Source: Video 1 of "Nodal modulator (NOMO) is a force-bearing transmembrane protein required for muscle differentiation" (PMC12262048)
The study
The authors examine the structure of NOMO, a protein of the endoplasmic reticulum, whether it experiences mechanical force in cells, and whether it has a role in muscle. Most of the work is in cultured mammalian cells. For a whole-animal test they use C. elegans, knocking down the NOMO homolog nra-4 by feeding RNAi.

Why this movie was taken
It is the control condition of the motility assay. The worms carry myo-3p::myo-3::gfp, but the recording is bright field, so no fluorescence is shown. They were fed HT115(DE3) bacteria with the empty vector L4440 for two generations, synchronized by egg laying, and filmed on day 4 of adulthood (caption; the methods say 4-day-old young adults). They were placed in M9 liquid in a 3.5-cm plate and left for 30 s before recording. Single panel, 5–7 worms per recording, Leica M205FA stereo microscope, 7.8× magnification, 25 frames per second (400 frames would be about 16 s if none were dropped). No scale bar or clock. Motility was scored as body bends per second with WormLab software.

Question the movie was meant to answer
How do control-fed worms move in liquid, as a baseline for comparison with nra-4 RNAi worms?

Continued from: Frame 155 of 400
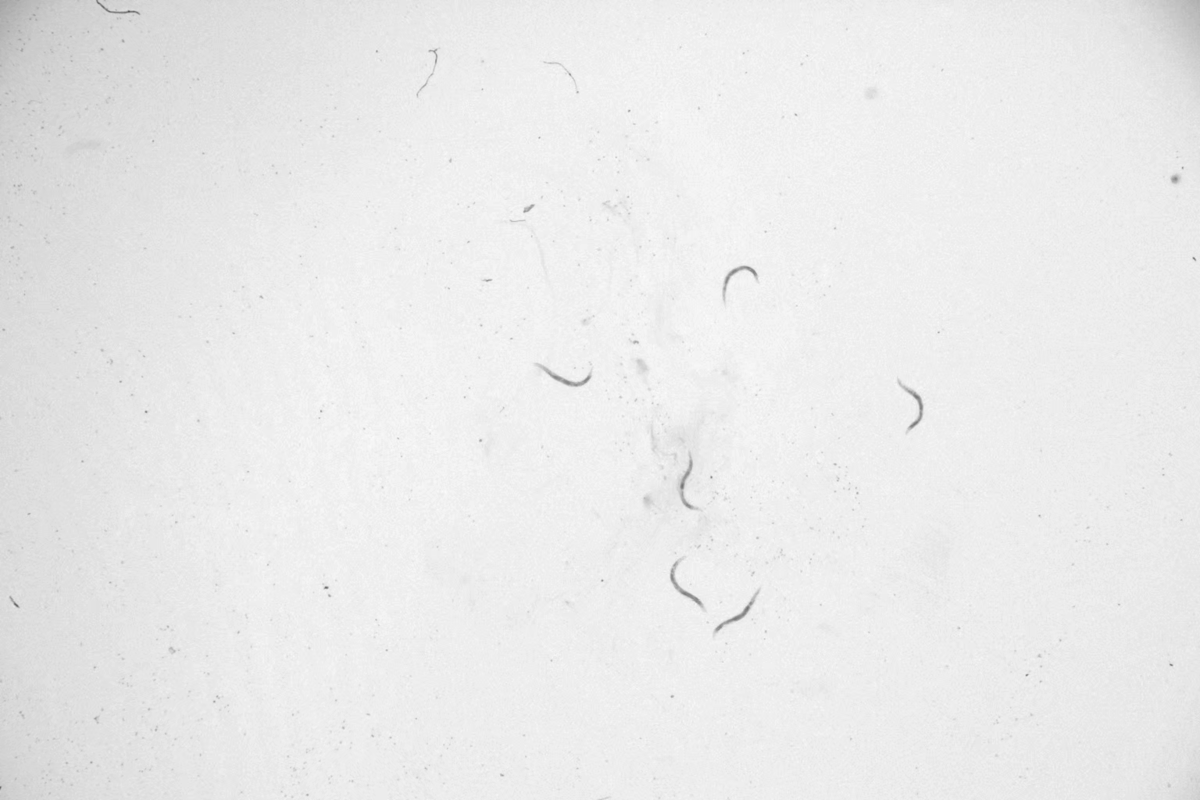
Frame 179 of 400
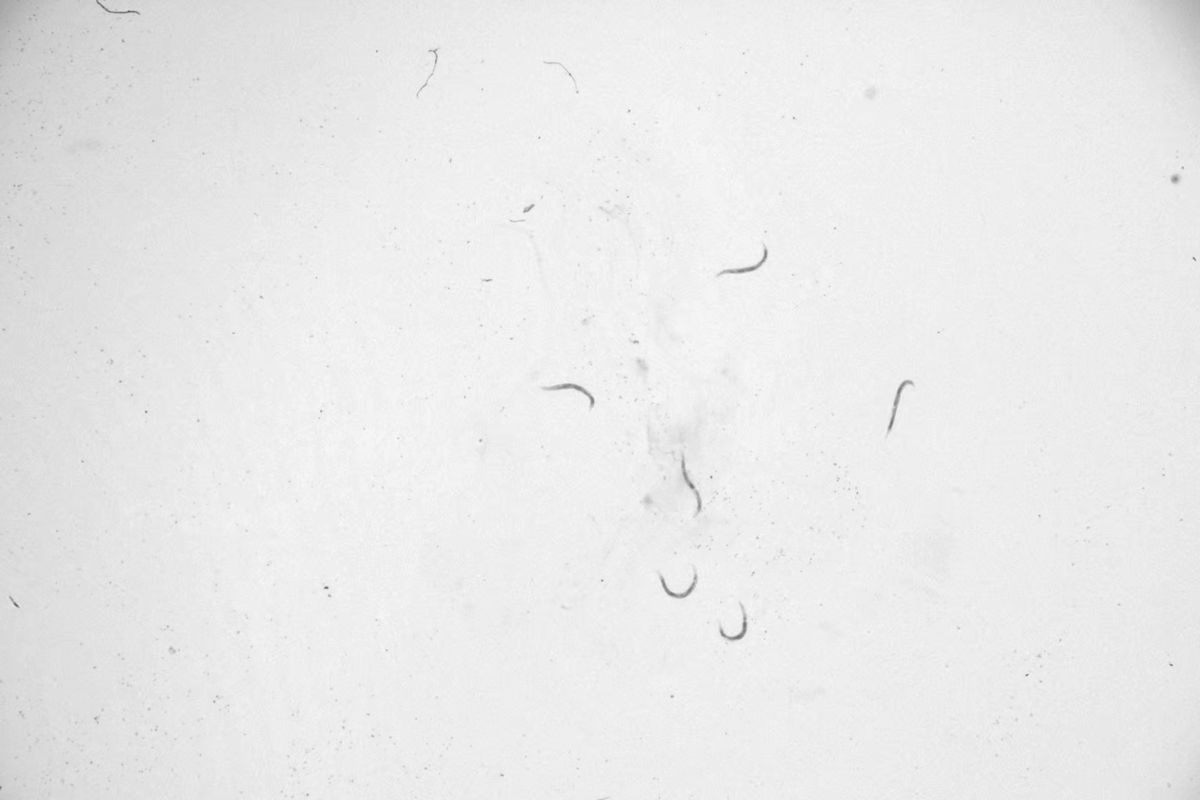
The lower-middle worm makes a second full coil. After its earlier deep strokes to one side, body-wall muscle switches to the opposite side, then keeps shortening until the body closes into a ring over about 0.3 s. By four frames later the ring has opened with the axis swung, and alternating bends resume. The leading end curls toward the same side as in its coil about 3 s earlier, and stays bent for about 1 s in all; motor drive there probably outlasted its half-cycle again, and the muscle still relaxes promptly.

The uppermost, left and central worms each fit two cycles into about 20 frames, or 2.5 per second if no frames were dropped, which argues against fatigue.

The lower-right worm repeats successive shapes at about 11 frames, near 2.3 cycles per second, but ends in a deep U where the S was due, so that stroke may be stretching into a turn. The rightmost worm bends both ways, though unevenly, and in its last few frames the new bend starts at the thin, tapered end that had been trailing, so it may be starting to swim backward.

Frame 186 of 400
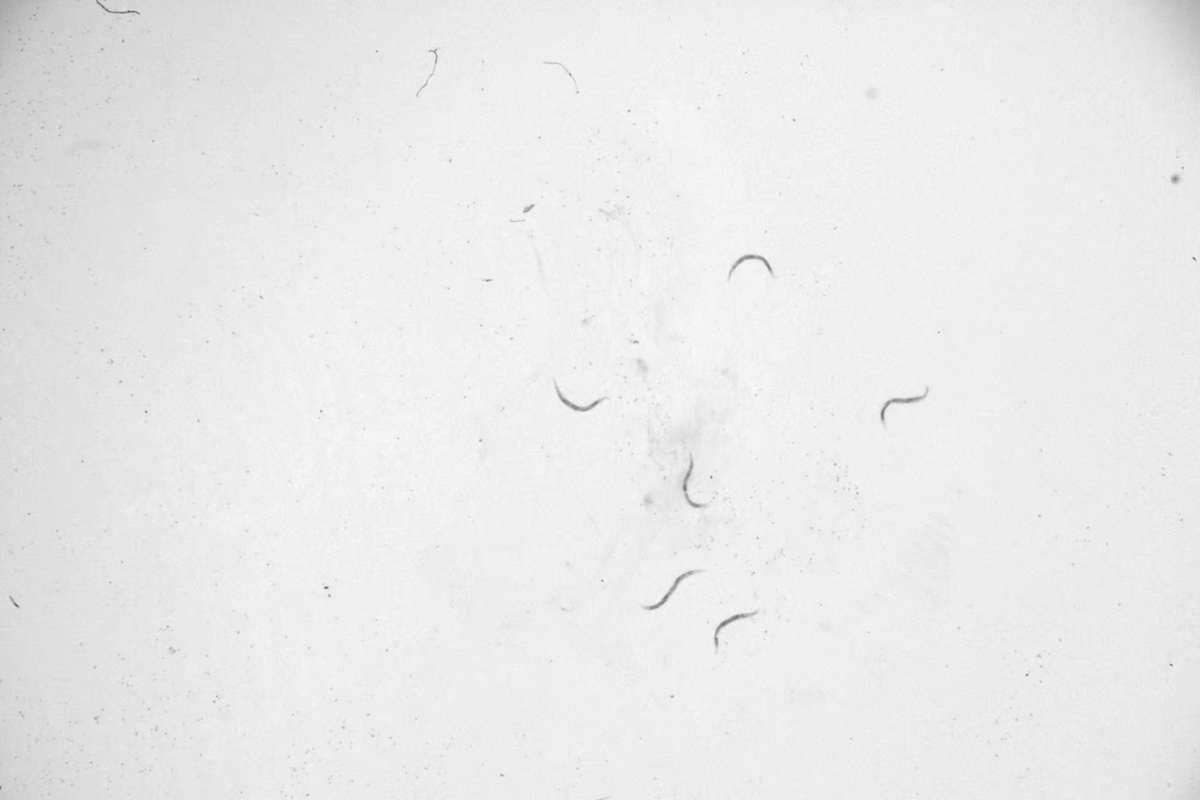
Body-wall contraction now travels along the body as a wave, and this short interval shows it in all six worms, but not in the same direction. In the uppermost and left worms, the new bend starts at one end while the old one persists at the other, producing an S before it spreads into a full opposite C within about five frames (0.2 s if none were dropped). That leading end is the blunter, darker one, and the worms drift toward it, so it is the head and they are swimming forward.

The rightmost worm is swimming backward. Its hook begins at the thin, tapered tail, moves toward the head, and the tail then flicks the other way, while the body shifts tail-first. Switching direction without stopping suggests that command neurons have handed control from the forward to the backward motor neurons; what prompted it is not visible.

In either direction successive muscle cells must contract with a small delay, probably set by motor neurons sensing the bend of neighbouring segments. Each wave needs roughly half a cycle to cross the worm, so C-shapes dominate.

The lower-right worm's deep U opens through an S into an opposite bend, so it was not the start of a full turn. The lower-middle worm is already entering its next reversal.

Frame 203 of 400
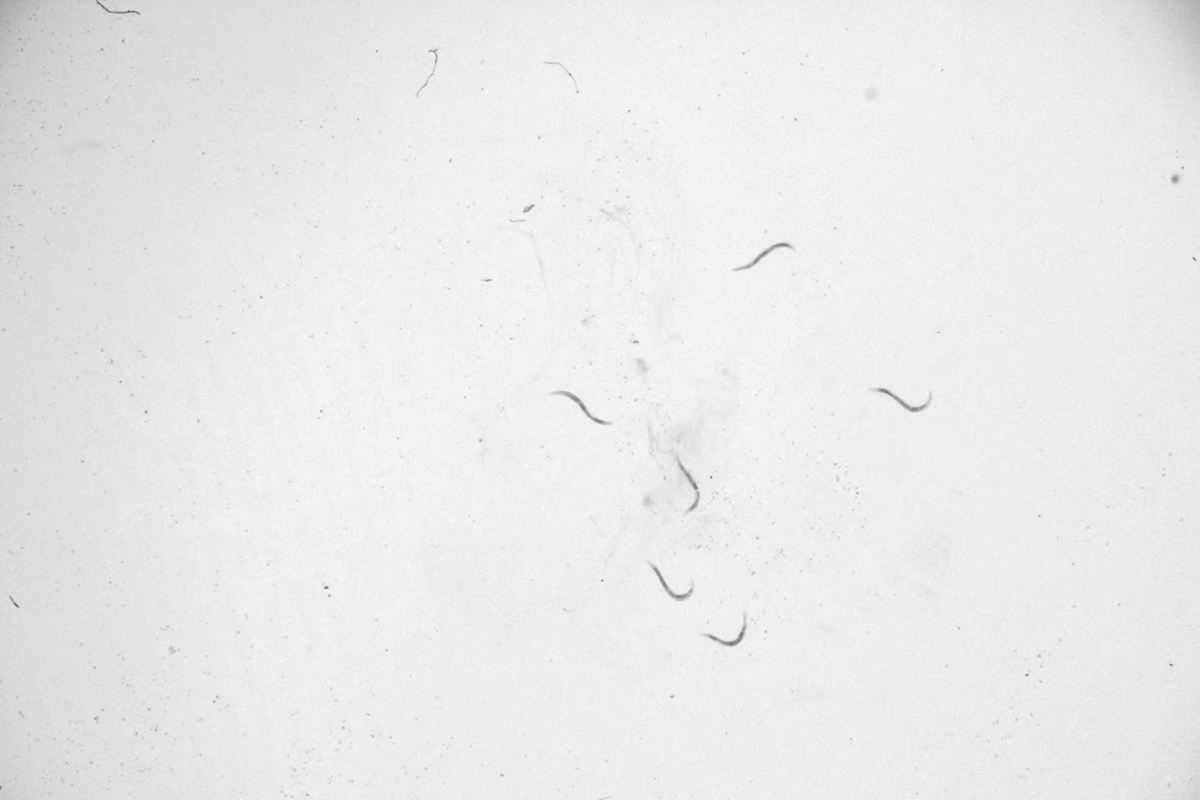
Two worms coil while four swim with steady alternation, and the coils arise in different ways. The rightmost worm ends its backward swim: its head folds, partly out of the plane of view, curls into a ring for about five frames, and then leads off forward along a new axis. In crawling worms, a reversal followed by a deep ventral head bend is the usual way to change heading (PMC3614513), and the same sequence probably operates here. The lower-middle worm has no backward phase; its leading end simply keeps curling during forward swimming, and its body stays nearly closed for about ten frames (0.4 s if none were dropped). Both then open within three frames, and the lower-middle worm's axis has swung strongly.

The coils overlap in time, but a common disturbance seems unlikely because the other four worms do not falter. This is the lower-middle worm's third coil, again toward the same side, so its drive probably switches to turning unusually often. A coil costs it roughly a cycle of alternation, which would lower its score with no loss of muscle strength.

The uppermost, left, central and lower-right worms each repeat successive shapes after about 11 frames, 2.3 cycles per second, at different phases. Their shared rate probably reflects similar age, temperature and fluid load rather than synchronization.

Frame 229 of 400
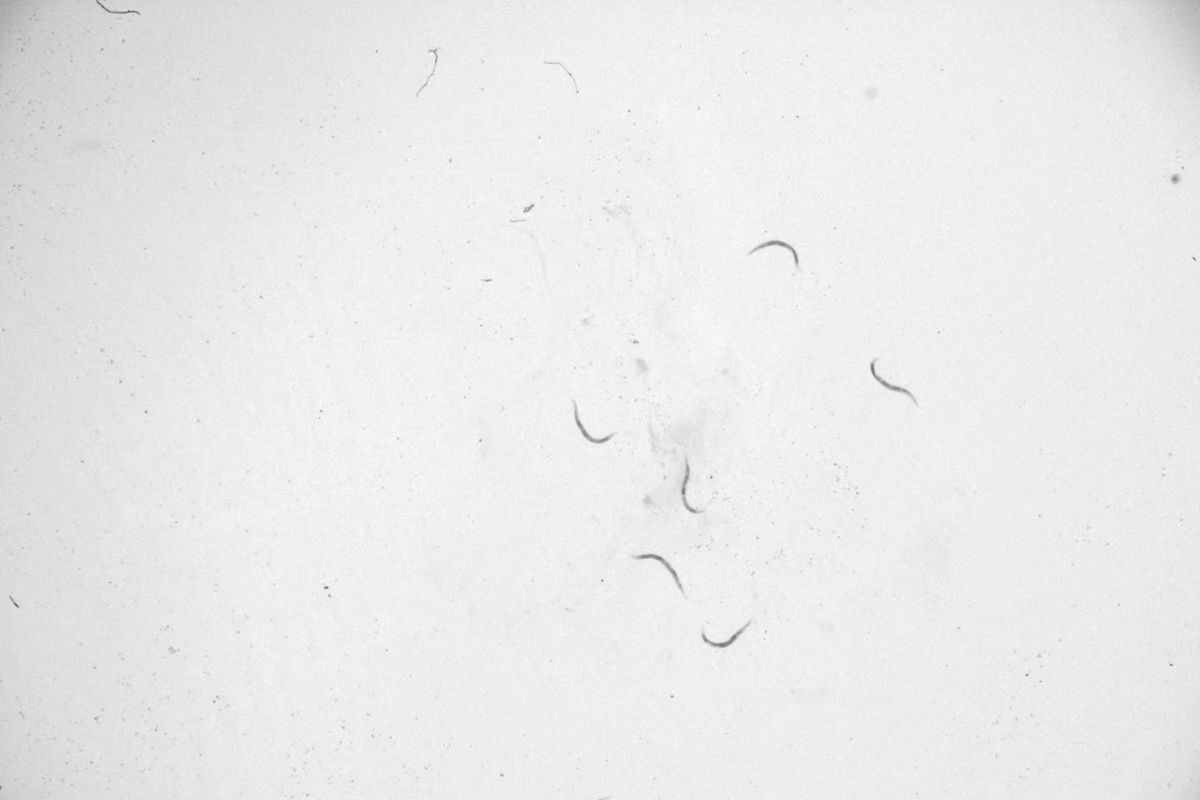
The lower-middle worm's motor circuit commits to turning again. Its body keeps its bend on the same side as the movement passes from one end to the other, then closes into a ring that lasts about twelve frames (0.5 s if none were dropped). Within five more frames it opens to a J, and then its muscle produces a smooth bend to the opposite side. This fourth coil, on the same side as the others, follows the third by only about 20 frames, strengthening the idea of a turning bout. The full contraction and quick release argue against muscle fatigue.

The lower-right worm shows the milder version: it stays in a deep U across two samples, stretching one cycle to about 17 frames, then reverses promptly. The rightmost worm leaves its turn and swims forward with bends to both sides, though those on the side of its coil remain deeper, so its drive may still be biased.

The left and central worms still complete two cycles in 22 frames, about 2.3 per second. The uppermost worm, after an initial deep hook, alternates faster, every 8–9 frames or near 2.8–3.

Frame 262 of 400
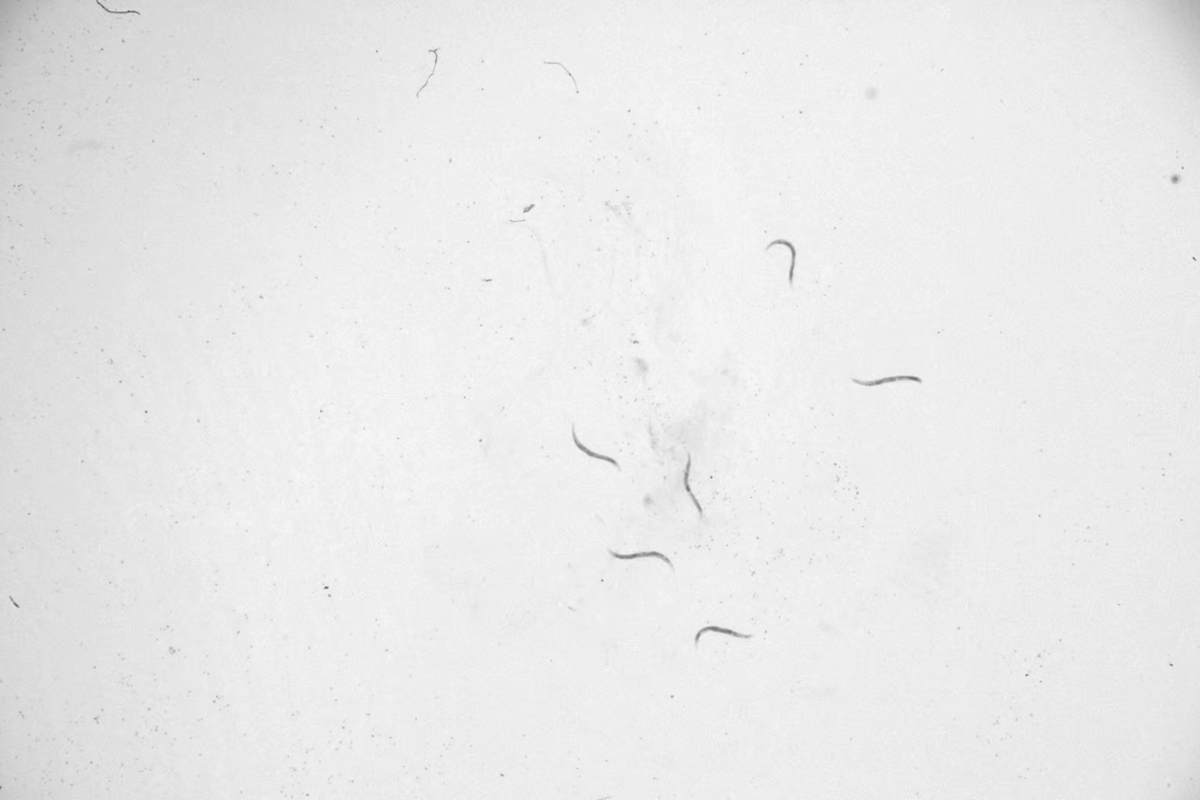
The lower-middle worm's turning bout has ended. Its muscle alternates between opposite C-bends and then passes through shallow S-shapes, with no coil for more than a second if no frames were dropped. The same muscles that closed its body into rings now keep pace near 2.3 cycles per second, so the coils probably came from a temporary change in motor command. In crawling worms, head motor neurons such as SMD and RIV help bias deep turning bends; a similar circuit might act here.

The rightmost worm makes a milder turn: it deepens a hook into a C, straightens within about six frames along a swung axis, then bends shallowly. The lower-right worm nearly closes a U but releases it just as quickly.

The left and central worms still reverse every half-cycle, near 2.3 per second. The uppermost worm slows to 16 frames per cycle, about 1.6 per second, because twice its head curls nearly into a ring for 10–11 frames while the return bend takes its usual 6. Prolonged drive to one side, rather than a slower rhythm on both, therefore seems to stretch the cycle.

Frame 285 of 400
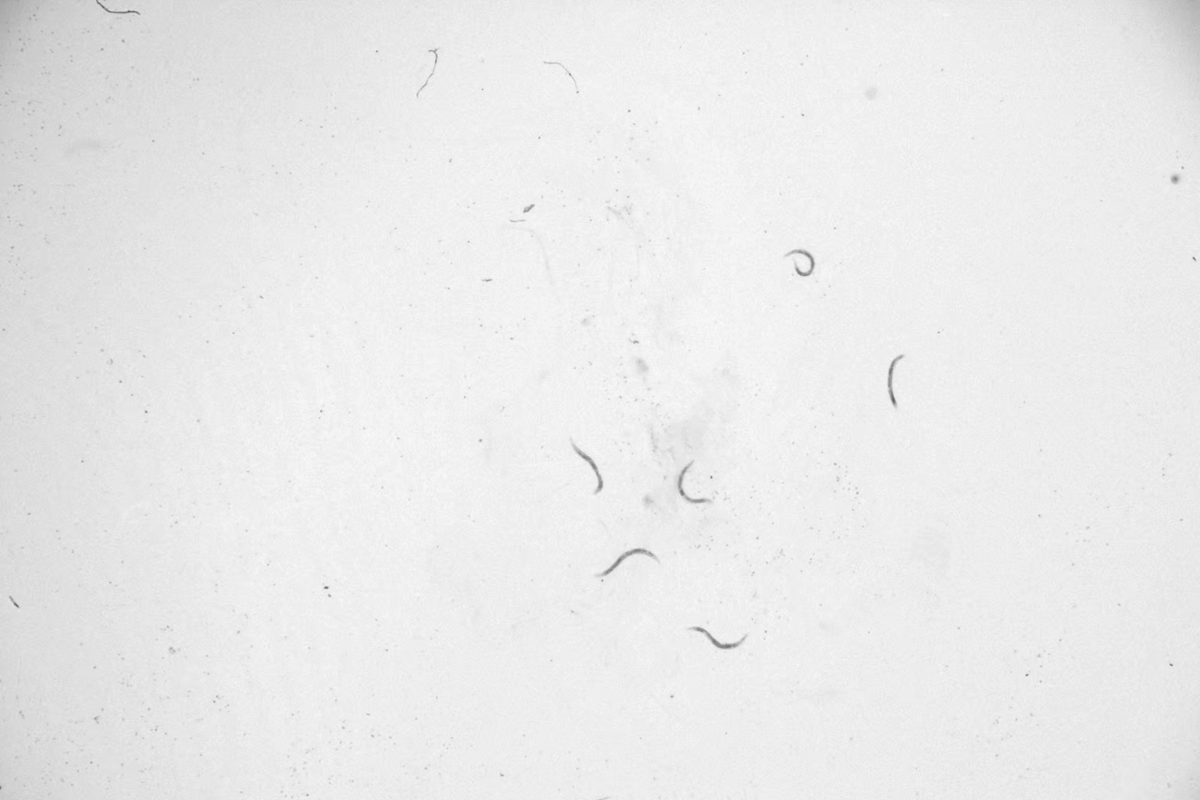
The motor rhythm keeps running while individual worms bias it into turns. The rightmost worm folds deeply, straightens along a rotated axis, then folds again about 12 frames later and opens along a steeper axis. That spacing matches a normal swimming cycle, so its rhythm generator is probably still cycling while drive to one muscle side dominates; body roll could hide some of the return bend.

The uppermost worm first completes quick cycles of 9–10 frames, about 2.6 per second if no frames were dropped. Its last bend then tightens into a ring, so sustained one-sided contraction has begun but release is not yet seen. Slow cycles thus appear only when one bend is prolonged.

The lower-right worm holds a deep U for about ten frames, stretching that cycle to 16, and after the opposite bend its wave changes direction: in the last few frames bending starts at the thin tail and the body begins to move tail-first. It has probably switched from the forward to the backward motor program.

The left, central and lower-middle worms repeat successive shapes at about 11 frames, 2.3 per second. With unchanged timing and full bends, muscle fatigue remains unsupported.

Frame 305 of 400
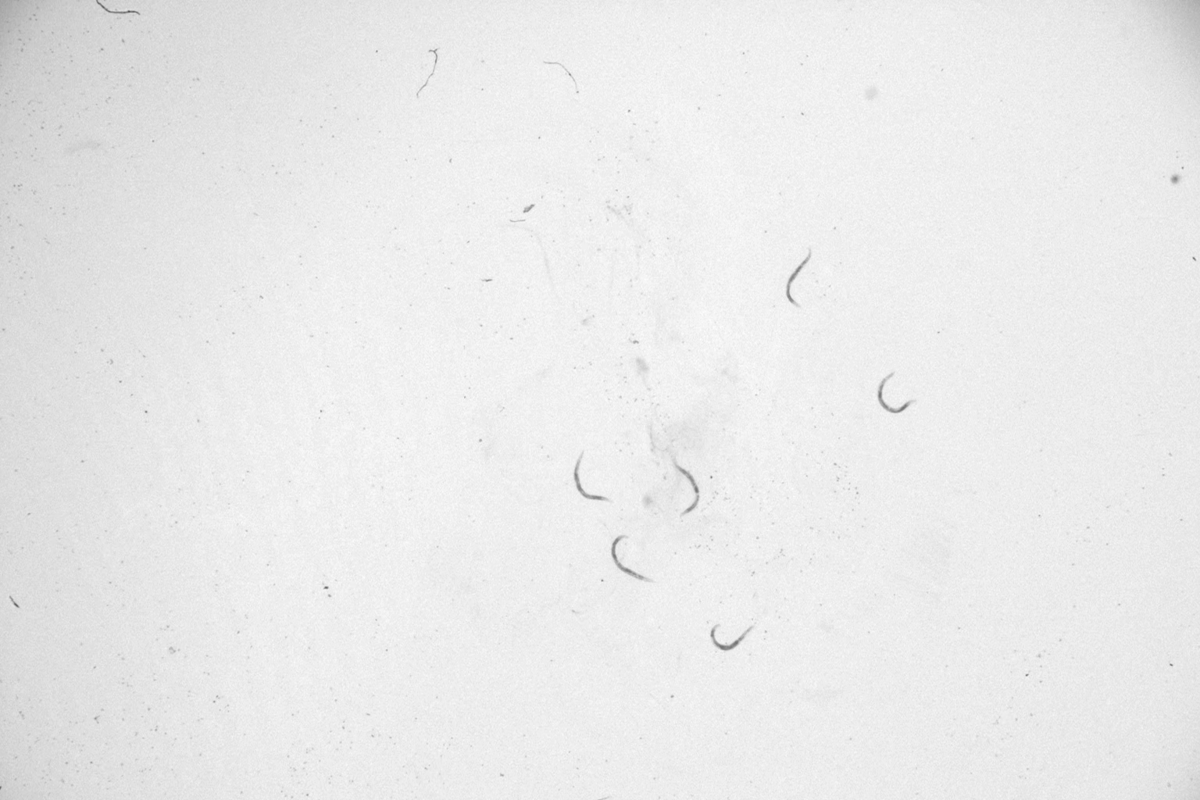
The lower-right worm swims backward through most of this interval. Each bend now begins at its thin tail and travels toward the head while the body moves tail-first, at about 13 frames per cycle, 1.9 per second if none were dropped. It then returns to forward drive with a deep bend at the head. No contact precedes the switch, so it was probably spontaneous or driven by a cue that is not visible.

The lower-middle worm's motor circuit starts turning again: body-wall muscle deepens a U into a ring, holds it nearly closed for about six frames (0.24 s), then releases it within four frames into a J along a much steeper axis. The next bend is toward the same side, so drive is still biased. This fifth coil, about 3 s after the fourth, shows that the turning bout I called over had only paused. It involves no backward swimming.

The uppermost worm's ring opens within three frames and reverses into an opposite arc. It nearly closes again about 14 frames after the first ring, then reverses again. Each such deep stroke stretches its cycle to 15–17 frames. The rightmost worm returns to clear two-sided bending.

The central worm lengthens one bend to about nine frames and slows as well, while the left worm keeps 11–12 frames. Bends remain deep, so fatigue is not established.

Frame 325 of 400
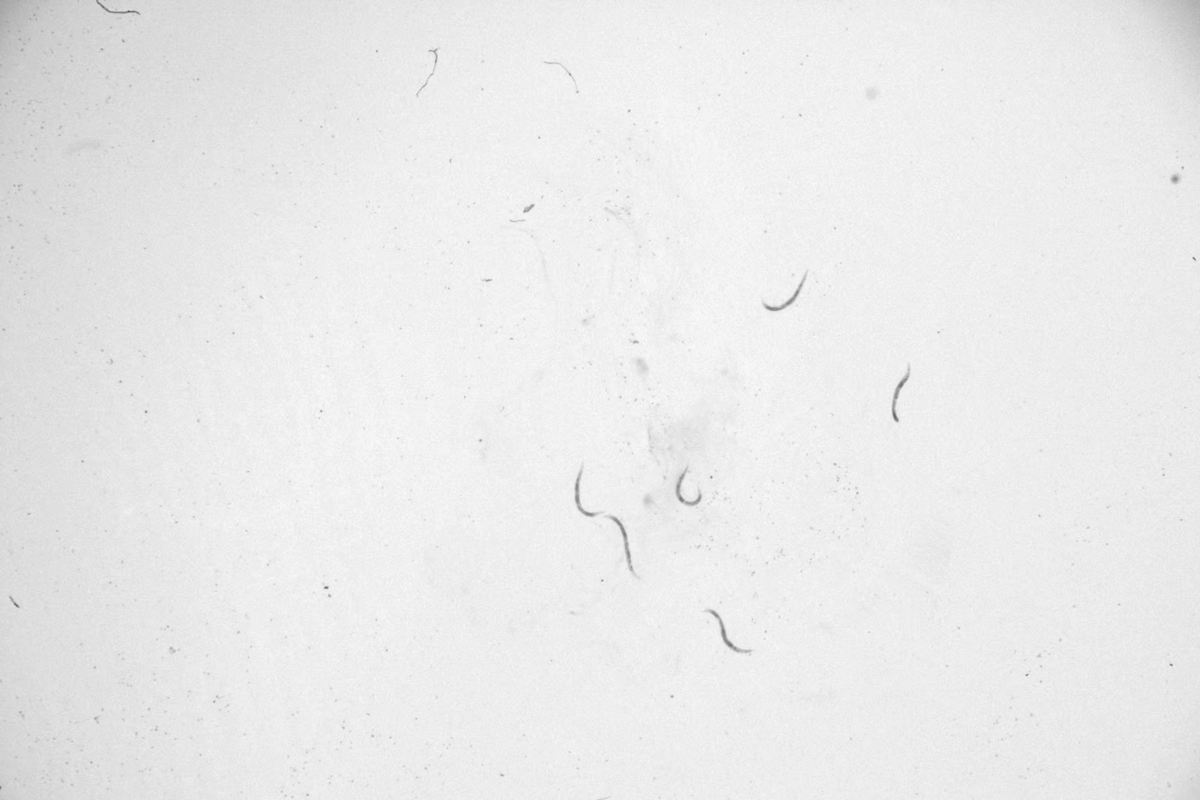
The lower-right worm completes a reorientation: after its backward swim, the head bends deeply, the body closes into a ring for about five frames (0.2 s if none were dropped), and it releases into an S just as quickly and swims forward along a new axis. This matches the rightmost worm's earlier backward-swim-then-coil sequence, so it is not a peculiarity of one animal. The uppermost worm also passes from an S into a near-ring, closes further, then opens within three frames along a strongly swung axis and bends normally again, but without swimming backward first.

After these prompt releases, the S recurs in the lower-right worm 10 frames later. The left, rightmost and lower-middle worms also repeat shapes after 10–11 frames, about 2.4 cycles per second, which argues against fatigue.

The central worm takes about 13 frames, near 1.9 per second, because bending toward one side persists while the opposite bend is brief and shallower. Unequal motor drive to its two muscle sides probably stretches the cycle, showing how steering can lower a score without weak muscle.

